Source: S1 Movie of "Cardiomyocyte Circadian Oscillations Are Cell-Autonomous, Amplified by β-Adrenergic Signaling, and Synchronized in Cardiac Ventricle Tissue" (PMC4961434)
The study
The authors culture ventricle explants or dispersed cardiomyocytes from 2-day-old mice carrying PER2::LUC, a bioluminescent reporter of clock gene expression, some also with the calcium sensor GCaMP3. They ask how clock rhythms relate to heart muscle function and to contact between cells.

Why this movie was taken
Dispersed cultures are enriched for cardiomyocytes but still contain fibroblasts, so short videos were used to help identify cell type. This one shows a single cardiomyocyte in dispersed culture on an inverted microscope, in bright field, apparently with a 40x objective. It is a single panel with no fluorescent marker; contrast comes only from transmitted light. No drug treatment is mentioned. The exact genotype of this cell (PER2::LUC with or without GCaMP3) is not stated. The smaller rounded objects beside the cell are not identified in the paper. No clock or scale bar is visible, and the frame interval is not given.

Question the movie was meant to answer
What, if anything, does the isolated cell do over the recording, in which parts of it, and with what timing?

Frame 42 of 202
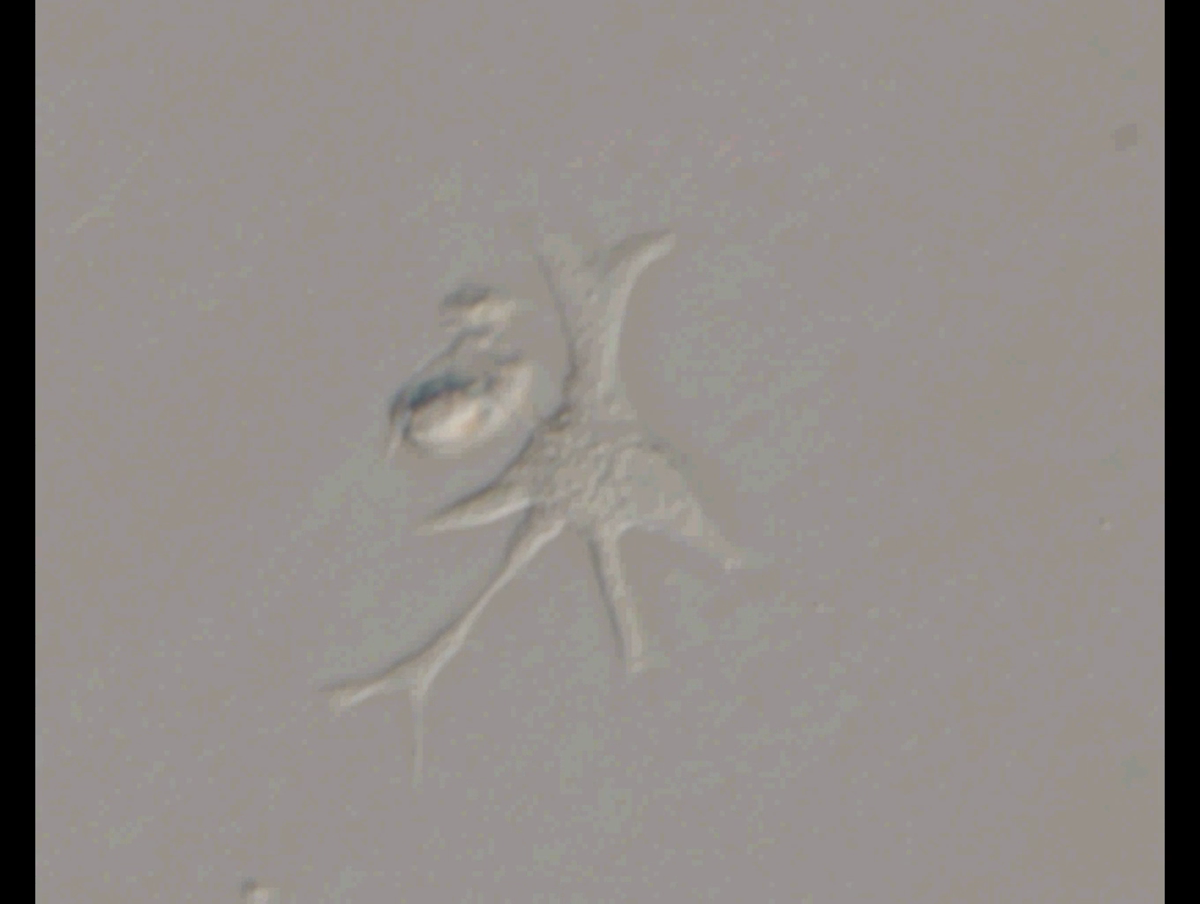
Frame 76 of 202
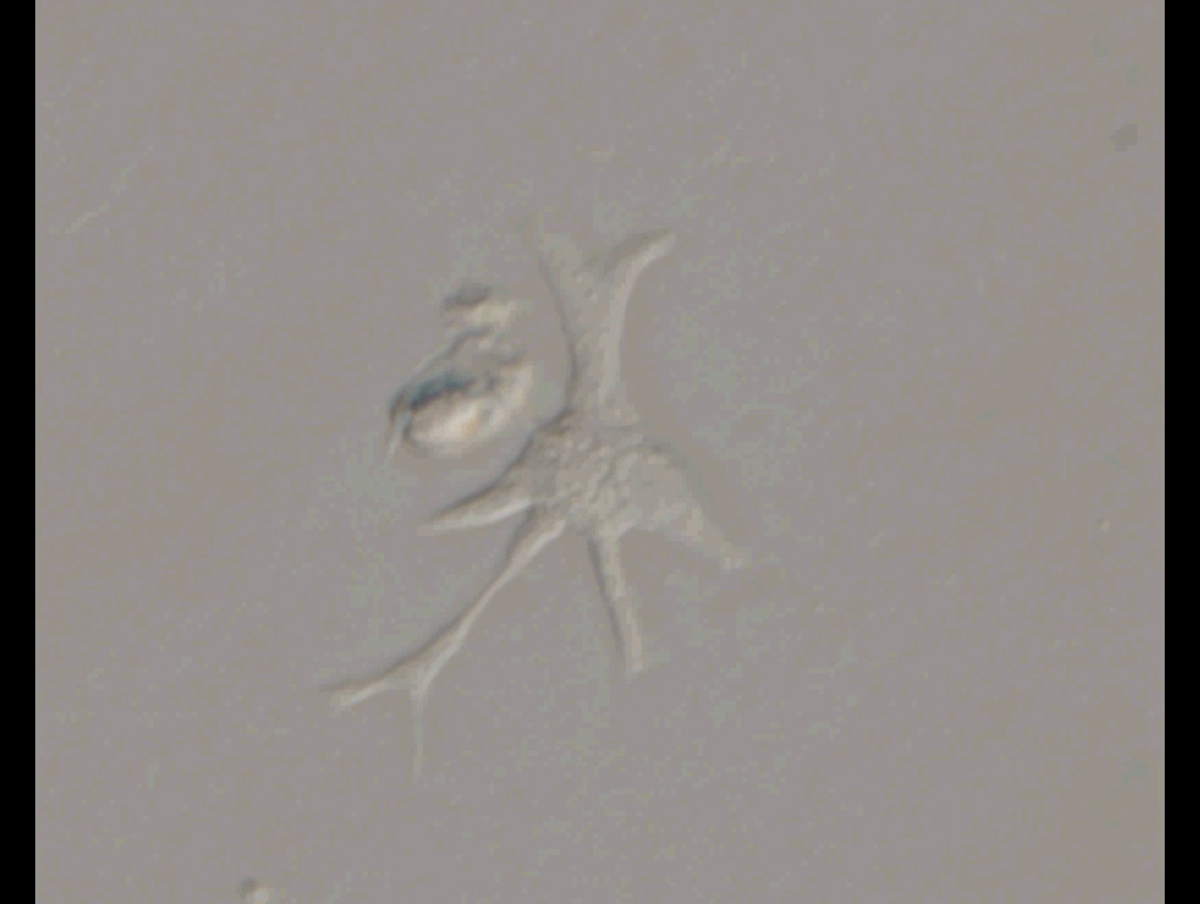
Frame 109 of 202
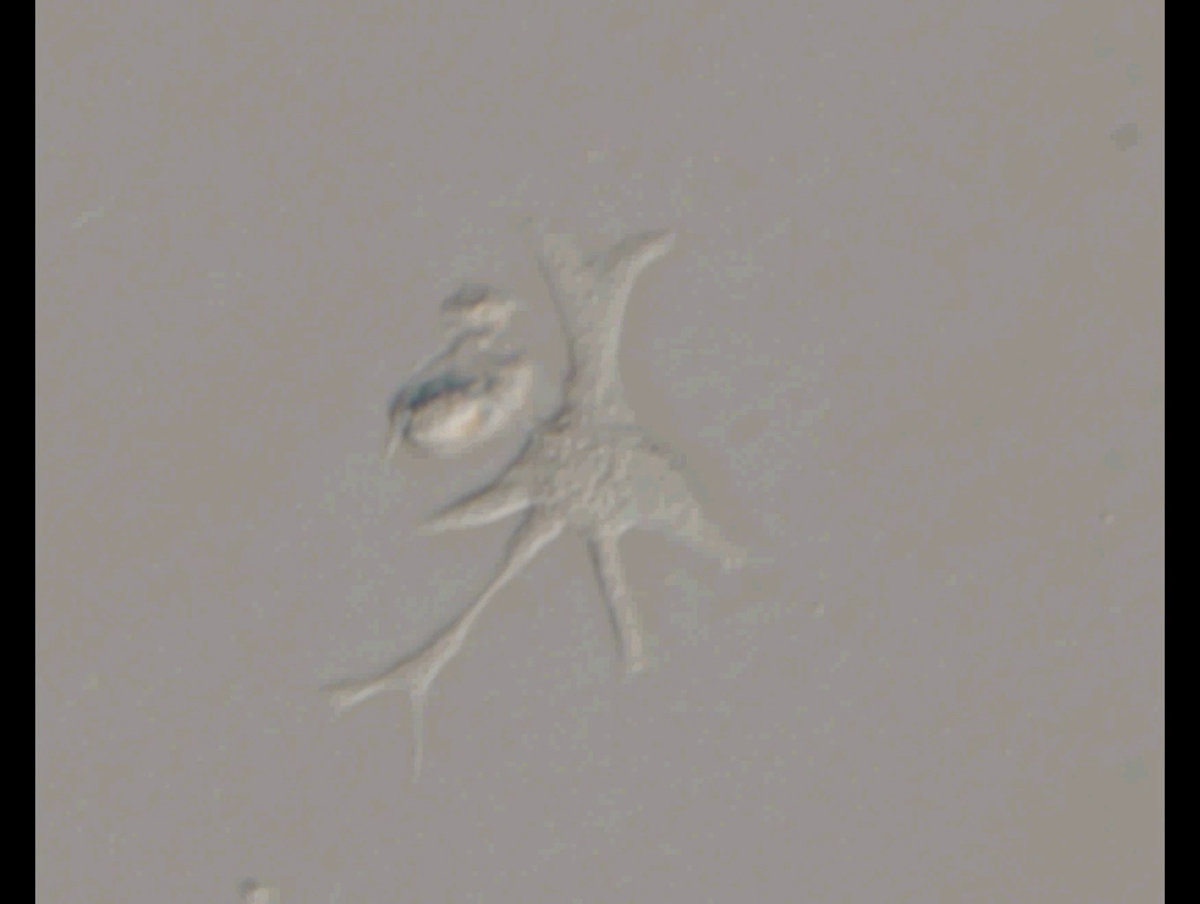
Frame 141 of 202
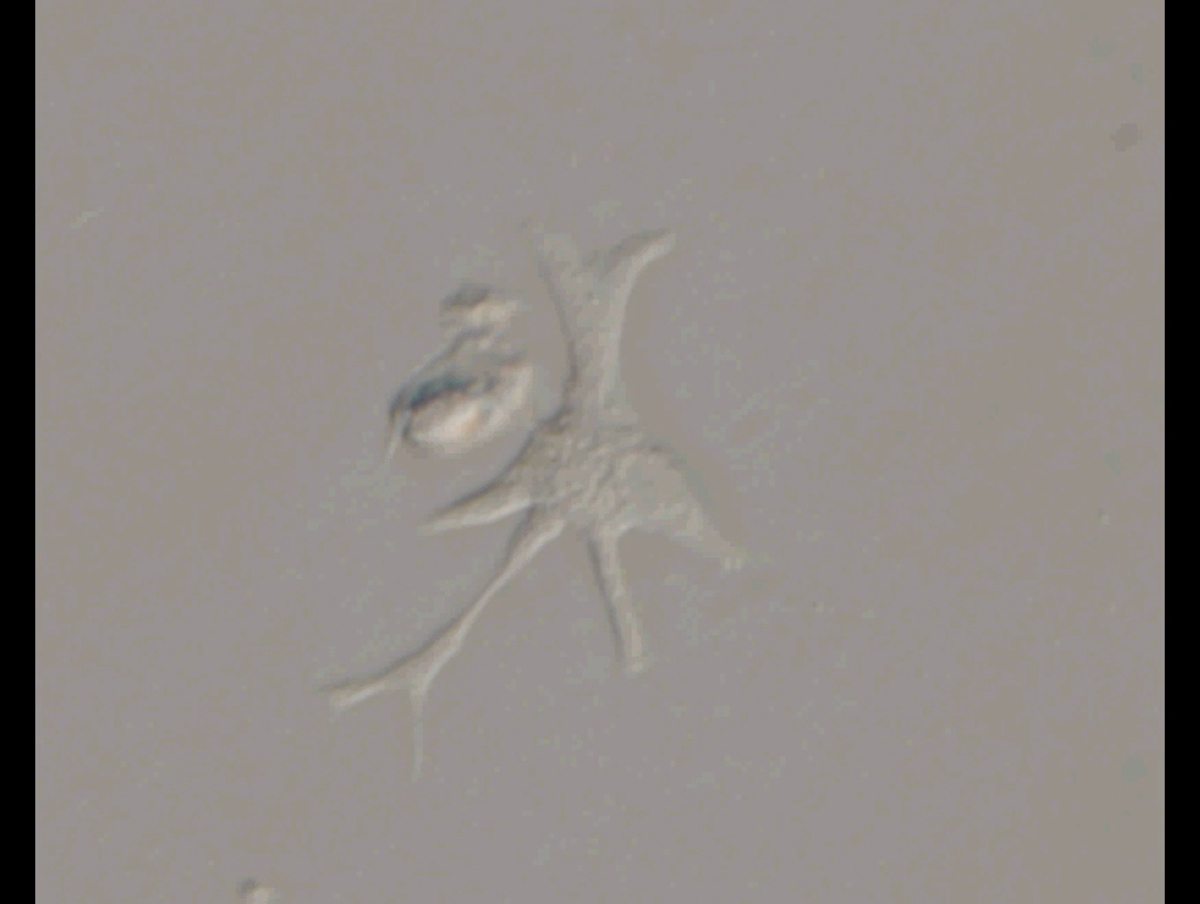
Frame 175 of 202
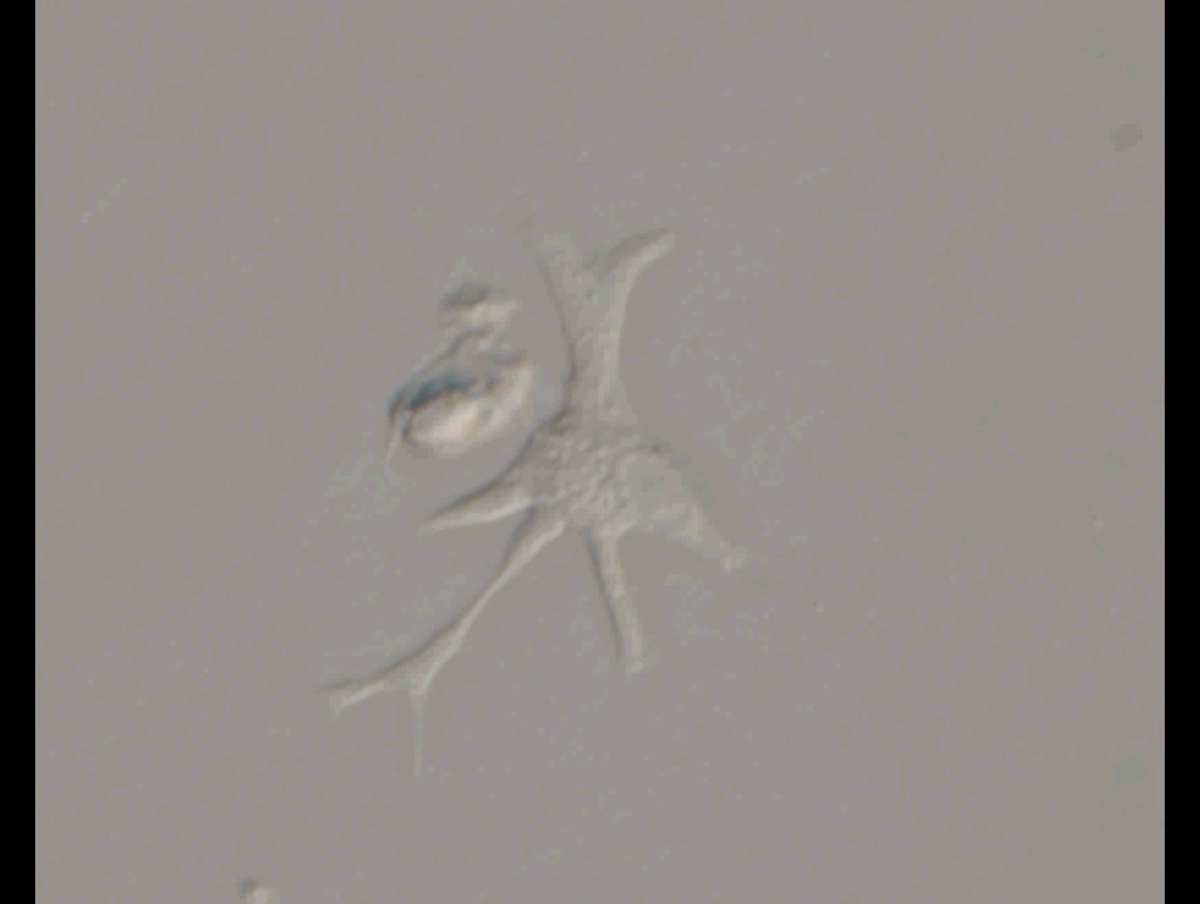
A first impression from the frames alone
Many beats start with a pull toward the forked arm, which is reversed one frame later by the main stroke. Seen: at frames 46, 75, 80, 90, 150, 156 and 162, among others, the junction and upper body first move toward the forked arm while the neck beyond holds still. One frame later the neck and arm roots are pulled into the body. The kymograph shows brief displacements of the body edge toward the forked arm at several of these times. Inference: myofibrils in the base of the forked arm may activate before those in the body, so the beat would have a preferred starting place in a single cell. Voltage spreads across a cell this size in far less than a video frame, so a visible delay would point to a slower step. Candidates are a travelling calcium release, uneven calcium release sites, or regional differences in myofibril maturity or load. A purely mechanical reading is also possible: all regions activate together but the stiffest or least loaded one moves first. Not every beat shows the first step, which may simply reflect when frames fall within the beat.

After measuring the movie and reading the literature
One heart cell's beats start in different parts
In one cultured mouse heart cell, 11 of about 34 beats visibly begin with a small pull in the base of one forked arm before the main body contracts, while at least 7 of 33 scored beats follow a different order, so this cell does not seem to contract all at once or always from the same place.

A heart muscle cell is usually pictured as contracting everywhere at once. The first reader noticed that in this isolated neonatal mouse cell many beats begin with a small pull toward the forked arm, reversed one frame later.

That observation holds. A strong first step is seen in 11 of about 34 beats, including all seven frames named. The junction moves 2.6 px toward the fork while the arm roots' inward stroke has not begun; one frame later it lies 3 px on the other side. Debris and the neighbouring round object stay still, and two halves of these frames give the same map, r=0.97. The map shows the base of the neck shortening while the body below is stretched. In other beats the step may simply fall between frames: its presence goes with how far one arm has relaxed just after, though not with a second arm.

The idea of one preferred starting place needs narrowing. By the direction of their motion loops, 24 of 33 beats go one way and 9 the other. A template built from the 24 never gives the other direction at any sampling phase, and 7 of the 9 fit it poorly; two, 109 and 118, fit it well and are ambiguous. In four frames the first move is visibly opposite, toward the lower body. There are also neck-side dips outside first steps, one of them without an immediate stroke.

Three things weaken this. The groups were defined from the same motion that separates them. One template fitted to all beats can give both loop directions, though with a worse fit. And simulated undersampling with a very short delay flips about 20% of loops. I put a truly varying order at 0.7.

The cause is untested. A uniform elastic cell activated everywhere together cannot reverse a displacement, so something regional differs. Local calcium release with more than one start site is one candidate; reversible spread of calcium release is known in atrial cells. Sarcomere tug-of-war, known in human stem-cell-derived cardiomyocytes and related to neighbour switching in neonatal rat cells, is as likely. The companion calcium movie shows no resolved lag within four cells, but is too coarse to decide.

The source paper uses the movie only to show that single cells beat; none of its figures plots motion inside a cell. What is left as new is modest: in this one cell, whole regions lead one another, and the order is not always the same. Video above 100 frames per second with a calcium dye would settle it.

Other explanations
1) Codec, blending or stage motion, 3%: blending rest and stroke cannot reverse direction; controls still; halves agree.
2) Missing first steps are a sampling effect: mainly true for forward beats. Presence goes with foot relaxation one frame after stroke onset (rho=-0.61, p=0.0002), but not with thin-root values (rho 0.11, p=0.53; rho 0.23, p=0.20). So the step may be in most forward beats, but is shown in 11.
3) Different order is undersampling of one sequence, 25%: a fixed-lag simulation flips 0-6% of loops at lags >=0.3 frame but 19-23% at 0.1 frame, near the observed 9/33 (27%). The empirical forward template flips 0%, the pooled one 40% with worse fit.
4) Sarcomere tug-of-war, unequal viscosity or nonlinear load with calcium rising everywhere together, 40%: can reverse a displacement without a calcium delay; if stochastic, could also vary between beats (PMC13574337). S2's lack of resolved lag fits this.
5) Local or travelling calcium release with more than one start site, 40%: fits varying order; no direct evidence in this cell.
6) Pull by the neighbouring round object, 3%: it does not move in first-step frames.
A uniform quasi-static elastic cell with one activation time course is rejected, because its displacements would scale together and never reverse (inference).

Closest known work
Nearest, opened in passages: PMC13574337, sarcomeres in single human iPSC cardiomyocytes in a stochastic tug-of-war; some lengthen while others shorten, varying between beats. Same: parts of one cell stretch while others shorten, with beat-to-beat change. Left as new: whole-region order in one spontaneously beating mouse neonatal cell, with a minority of beats in a different order.
PMC13542557 (opened in passages): neonatal rat sarcomeres switch phase with neighbours; five-sarcomere scale, mainly under warming.
PMC9855423 (opened in passages): in rabbit atrial cells lacking T-tubules, calcium release spreads wave-like from edge to centre, and the direction can reverse in alternans. Same idea of reversible direction; differs in being calcium, atrial, paced, edge-to-centre and within the large transient.
PMC3984432 (opened in passages): video tracking by sectors of unevenly beating single iPSC cardiomyocytes; no order switch in passages read.
Not opened, abstract openings only: PMC3192718, early and delayed calcium release sites in myocytes with few T-tubules; PMC9842683, about 118 µm/s calcium waves in permeabilised rat hearts.

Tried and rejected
Stage shake or codec (controls still). Step presence set by the preceding pause: rho 0.11, p=0.54. Different-order beats set by the preceding interval: p=0.44. Step absence as a biological difference: not claimed, sampling explains much of it. Clustering of all 9 beats in runs (7 runs, p=0.0025) is not relied on: it includes ambiguous 109 and 118 and was not retested without them. Mirror-image field (y correlation -0.82) is from 3 frames chosen partly by their sign, so only descriptive. Usual first-step beats do not show a clear mirror ending (y correlation -0.19). Calcium lag in S2: none resolved. Speed in µm/s: not given.

